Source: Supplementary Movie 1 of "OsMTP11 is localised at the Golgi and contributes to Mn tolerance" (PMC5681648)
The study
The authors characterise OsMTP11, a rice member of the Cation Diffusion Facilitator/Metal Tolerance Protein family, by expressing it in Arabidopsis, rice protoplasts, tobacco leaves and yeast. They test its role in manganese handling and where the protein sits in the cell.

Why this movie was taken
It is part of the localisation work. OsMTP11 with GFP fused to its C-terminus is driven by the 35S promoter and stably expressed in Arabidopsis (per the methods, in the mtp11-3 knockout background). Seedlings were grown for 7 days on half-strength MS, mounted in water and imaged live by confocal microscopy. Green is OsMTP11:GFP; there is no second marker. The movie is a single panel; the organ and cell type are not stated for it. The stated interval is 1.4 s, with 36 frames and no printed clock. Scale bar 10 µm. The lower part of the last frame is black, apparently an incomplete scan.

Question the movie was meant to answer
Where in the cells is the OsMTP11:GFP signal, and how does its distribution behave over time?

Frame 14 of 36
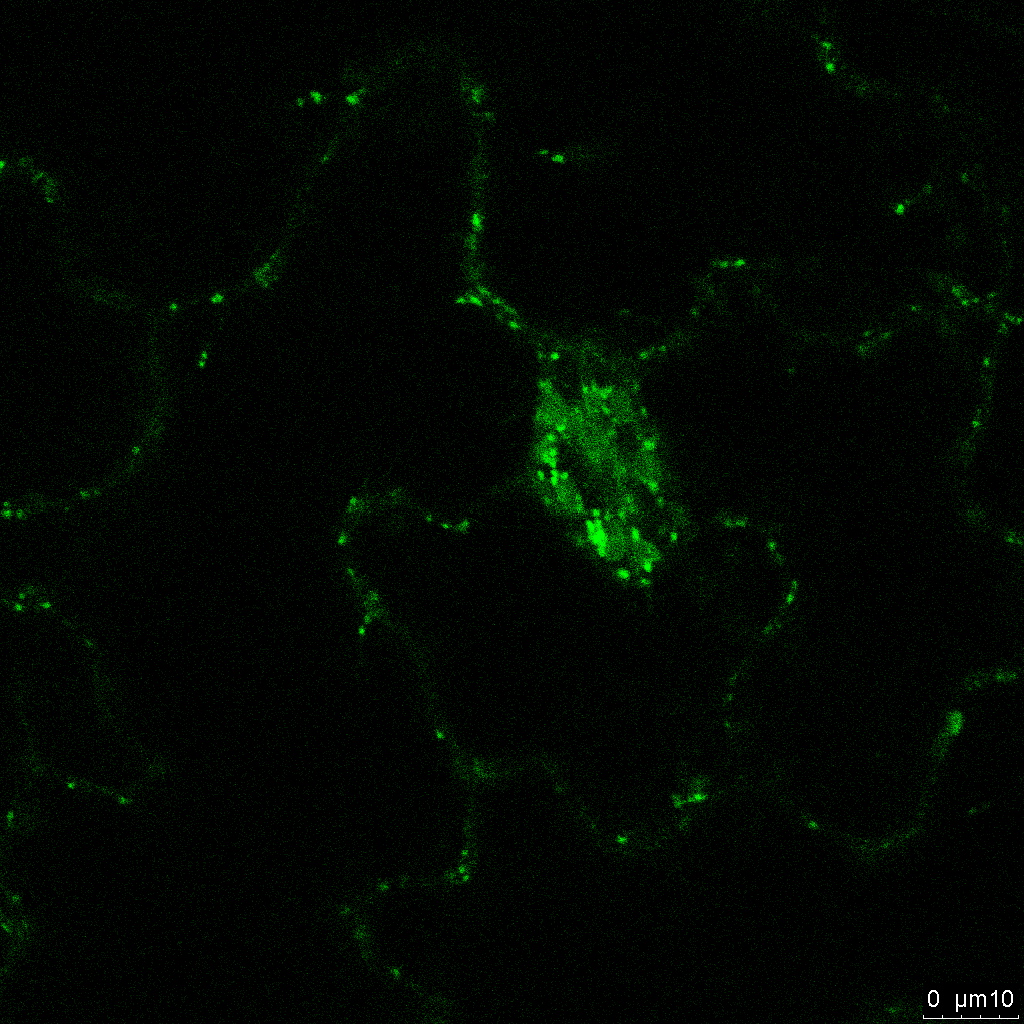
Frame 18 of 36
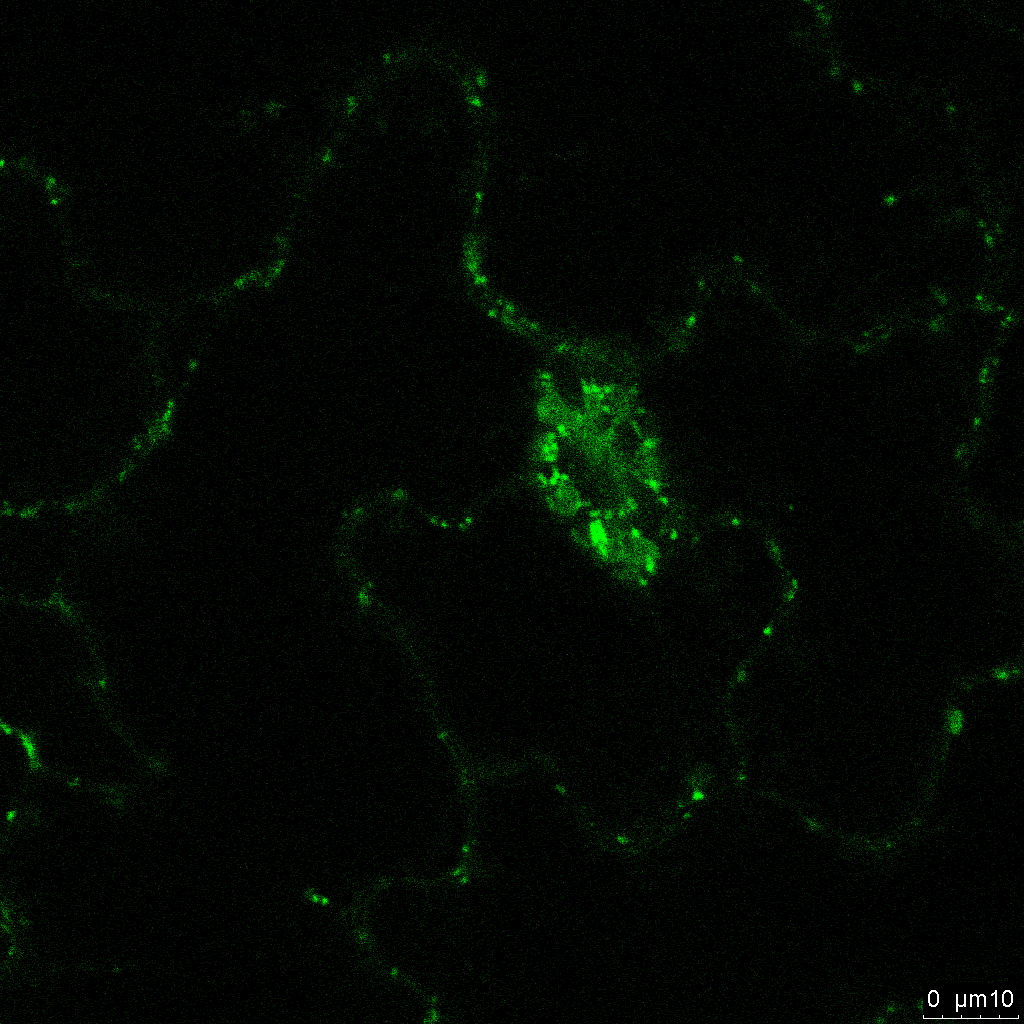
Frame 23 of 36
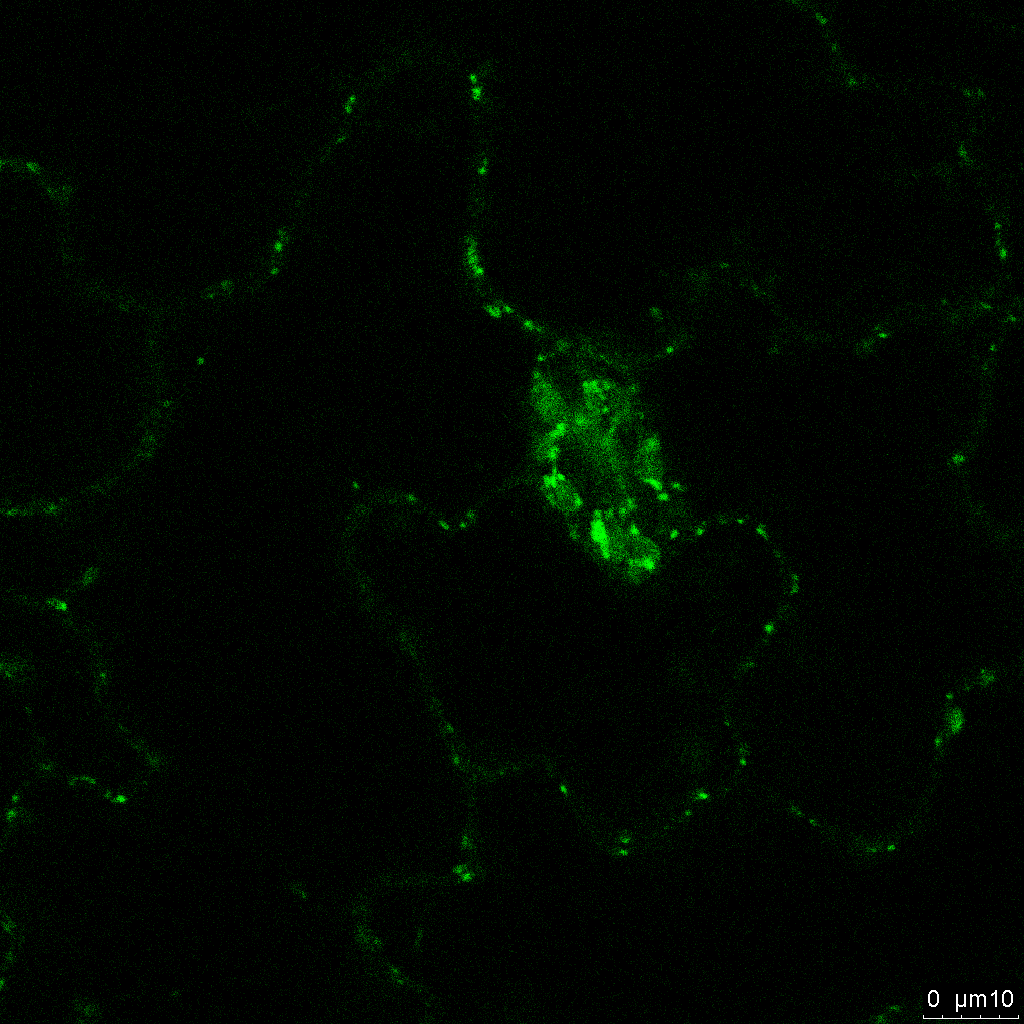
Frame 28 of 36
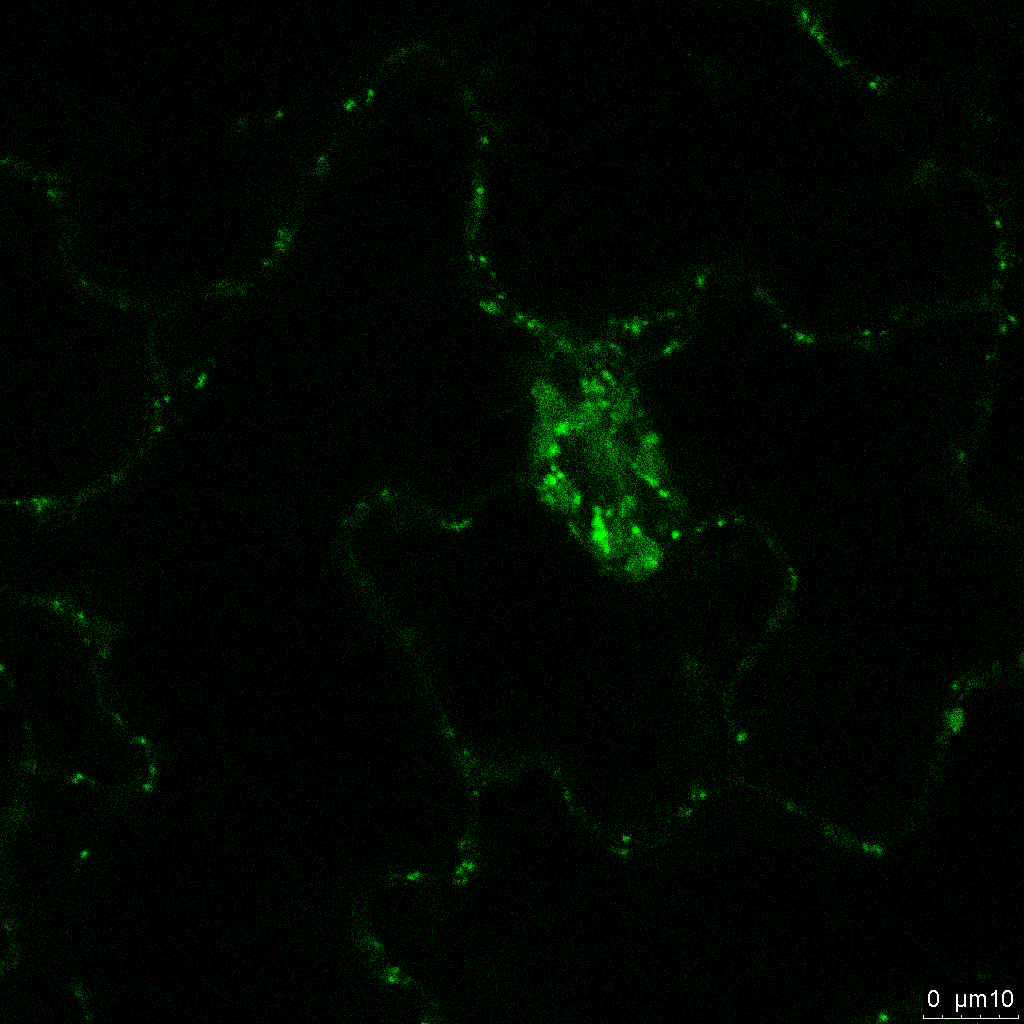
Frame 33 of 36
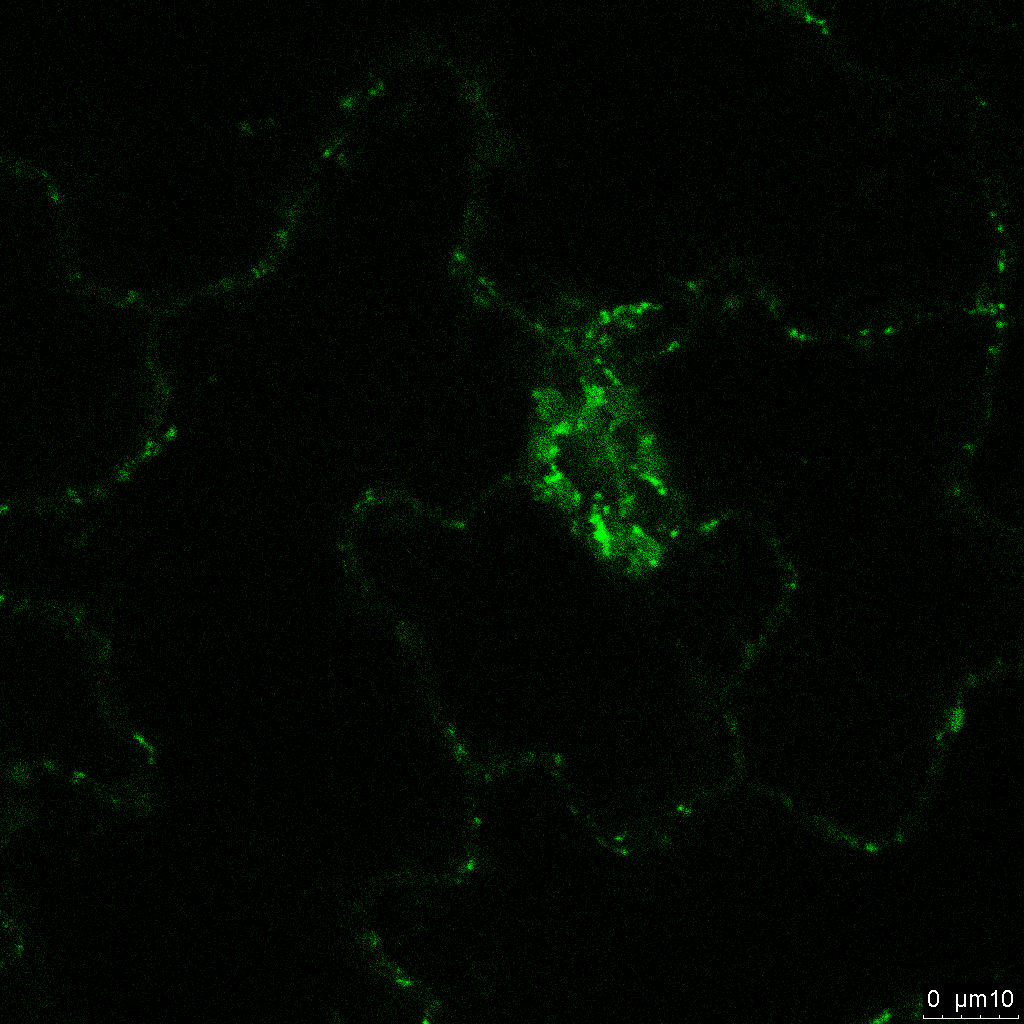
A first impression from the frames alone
One off-wall spot catches OsMTP11:GFP bodies repeatedly, ending in a loop and then a ring. Seen: the notes record a loop-like cluster (about frames 25-28) and a ring about 4 µm across (frames 35-36) within about 2 µm of each other. The contact sheets show earlier visits to nearly the same spot: a bright pair in frame 15 (faint in 14) and a single body in frame 21. The site therefore recurs over about 30 s and is occupied first by one or two bodies, then by a crowd. Inference: a lasting local feature holds or turns the traffic. It could be an actin-strand junction, an eddy where streams meet, an ER-plasma membrane anchor, or an unlabelled plastid or nucleus that bodies crowd around. A ring of separate bodies around a dark centre favours an obstacle or a curved track over random crowding.

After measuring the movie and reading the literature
Golgi bodies revisit a spot on a strand
In one leaf epidermal cell, a spot just off the wall is visited five times in 36 frames by glowing Golgi-like bodies, and by the later visits it lies on a bridge of cytoplasm that has come into view, so a special trapping site is possible but not needed.

What cannot be tested comes first. This is one optical plane, one colour and one cell, and the paper has no other movie. Depth, actin, ER and plastids are unseen, so any cause is inference.

The first reader saw glowing bodies return to a spot about 2 µm off a pavement-cell wall. They do: the spot is empty for 13 frames, then has five visits, in frames 14-16, 21, 23, 25-30 and 32-36. The stable loop and the 4 µm ring are not confirmed. A ring appears in one frame, the last, about 2.7 µm across.

The surroundings change meanwhile. With the bodies masked out, faint diffuse signal around the spot rises from 4 to 10 grey levels by frames 25-30, whatever the mask size. None of 2,000 randomly placed strips off the walls rises as much. Averaged frames show a bridge across the corner of the cell with a dark gap beside it. The final crowd leaves the left wall corner and crosses this bridge at about 1.6 µm/s, similar to published Golgi streaming (1.1 µm/s mean). So by the later visits the spot lies on a strand or sheet of cytoplasm. That much is seen.

Extending it to the first visit is inference. In frames 14-19 the haze is still at its starting level. Two of the five visits last one frame, with no neighbour within 4 µm before or after, as if a thin strand crossed the plane there; chance passage or an anchor would also fit.

Is the spot a trap? Some measurements favour it: it is the busiest off-wall peak in the field, a local peak along the bridge, and the crowd slows there. Others do not. Its occupancy is at the 65th-82nd percentile of wall positions, or the 85th-92nd from frame 14 on, and its longest stay is ordinary. Two other off-wall spots have five and six visits. Slow steps are common elsewhere (65% of 1,337), and pauses are usual for these organelles. The spot was also picked after watching.

An obstacle inside the ring is unsupported rather than excluded: glow from the bodies hides whether its centre is dark. Bodies stay sharp throughout, but a small local shift in depth could have brought the bridge into view.

Fig 4a shows these cells without a bridge, and the paper reports only mobile Golgi-like dots. Organelles streaming on strands are well known. What remains new is one unreplicated hint of a pausing site.

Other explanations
1. Lasting local anchor or junction that catches bodies, about 0.15. For: local peak along the bridge, 6-frame stay in 25-30, slowing in 34-36, and visits in 14-16 before any bridge haze. Against: empty in 13 of 13 first frames; stays and occupancy within the wall range; 2 of 5 visits last one frame; the spot was chosen after watching. It can coexist with the strand.

2. Local focus or tissue shift as the whole cause of the bridge, about 0.1. For: 0.7 µm lateral drift; guard-cell pattern correlation to frame 1 falls to 0.82; the wall haze beneath fades as the bridge brightens. Against: puncta sharpness steady; 0 of 2,000 other off-wall corridors brighten as much. The crowd's travel is real motion in either case.

3. Obstacle such as an unlabelled plastid or nucleus, about 0.05. For: bodies around a centre in frame 36. Against: one frame only, centre about 1.4 µm from the earlier visits, area crossed by bodies in 25-34. The centre's brightness (23) does not decide, because glow from the surrounding bodies fills it (halo).

4. Noise: rejected; bodies are far above background. Unrelated bodies passing by chance in the early visits is not excluded; 2 other spots reach 5-6 visits.

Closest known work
Nearest: PMC2504477 (passages opened): fast organelles run along transvacuolar strands with actin cables in plant epidermal cells. Same: organelle traffic on strands off the wall. Differs: peroxisomes followed, actin labelled, other species. What is left as new: only one unreplicated site where successive bodies may pause.

PMC4591342 (passages opened): Golgi mean speed 1.1 µm/s in N. benthamiana. Same speed range; no single-site claim in the passages read.

PMC13680970 (passages opened): organelles alternate runs and wiggling pauses, 50-60% of time wiggling. Accounts for ordinary pauses; N. benthamiana.

PMC3953408 (passages opened): circular actin bundles are turnaround tracks for mitochondria in root hairs. Closest to the ring; other cell and organelle.

PMC1190192 (passages opened): transvacuolar strands and membrane sheets in tobacco suspension cells. Same kind of structure, tonoplast marker.

PMC4411111 (not opened; abstract opening only): transvacuolar strands are transient in Arabidopsis.

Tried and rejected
First tracking script gave no output, rerun as a check. Uniqueness by visit number rejected: 2 other off-wall spots match it. Reading the ring centre as 'as bright as cytoplasm, so no obstacle' was withdrawn: glow from neighbouring bodies reaches it. The full rise to 17 in corridor haze was withdrawn for the same reason; the 10-11 of frames 25-30 survives. A bridge at the 2 other revisited spots, or at 2 further off-wall spots, was looked for and not found. The left-tile drift in a check disagrees with the rest because moving bodies dominate it. Searches for Golgi pausing sites, clusters, vortices and ER anchors found no such ring.

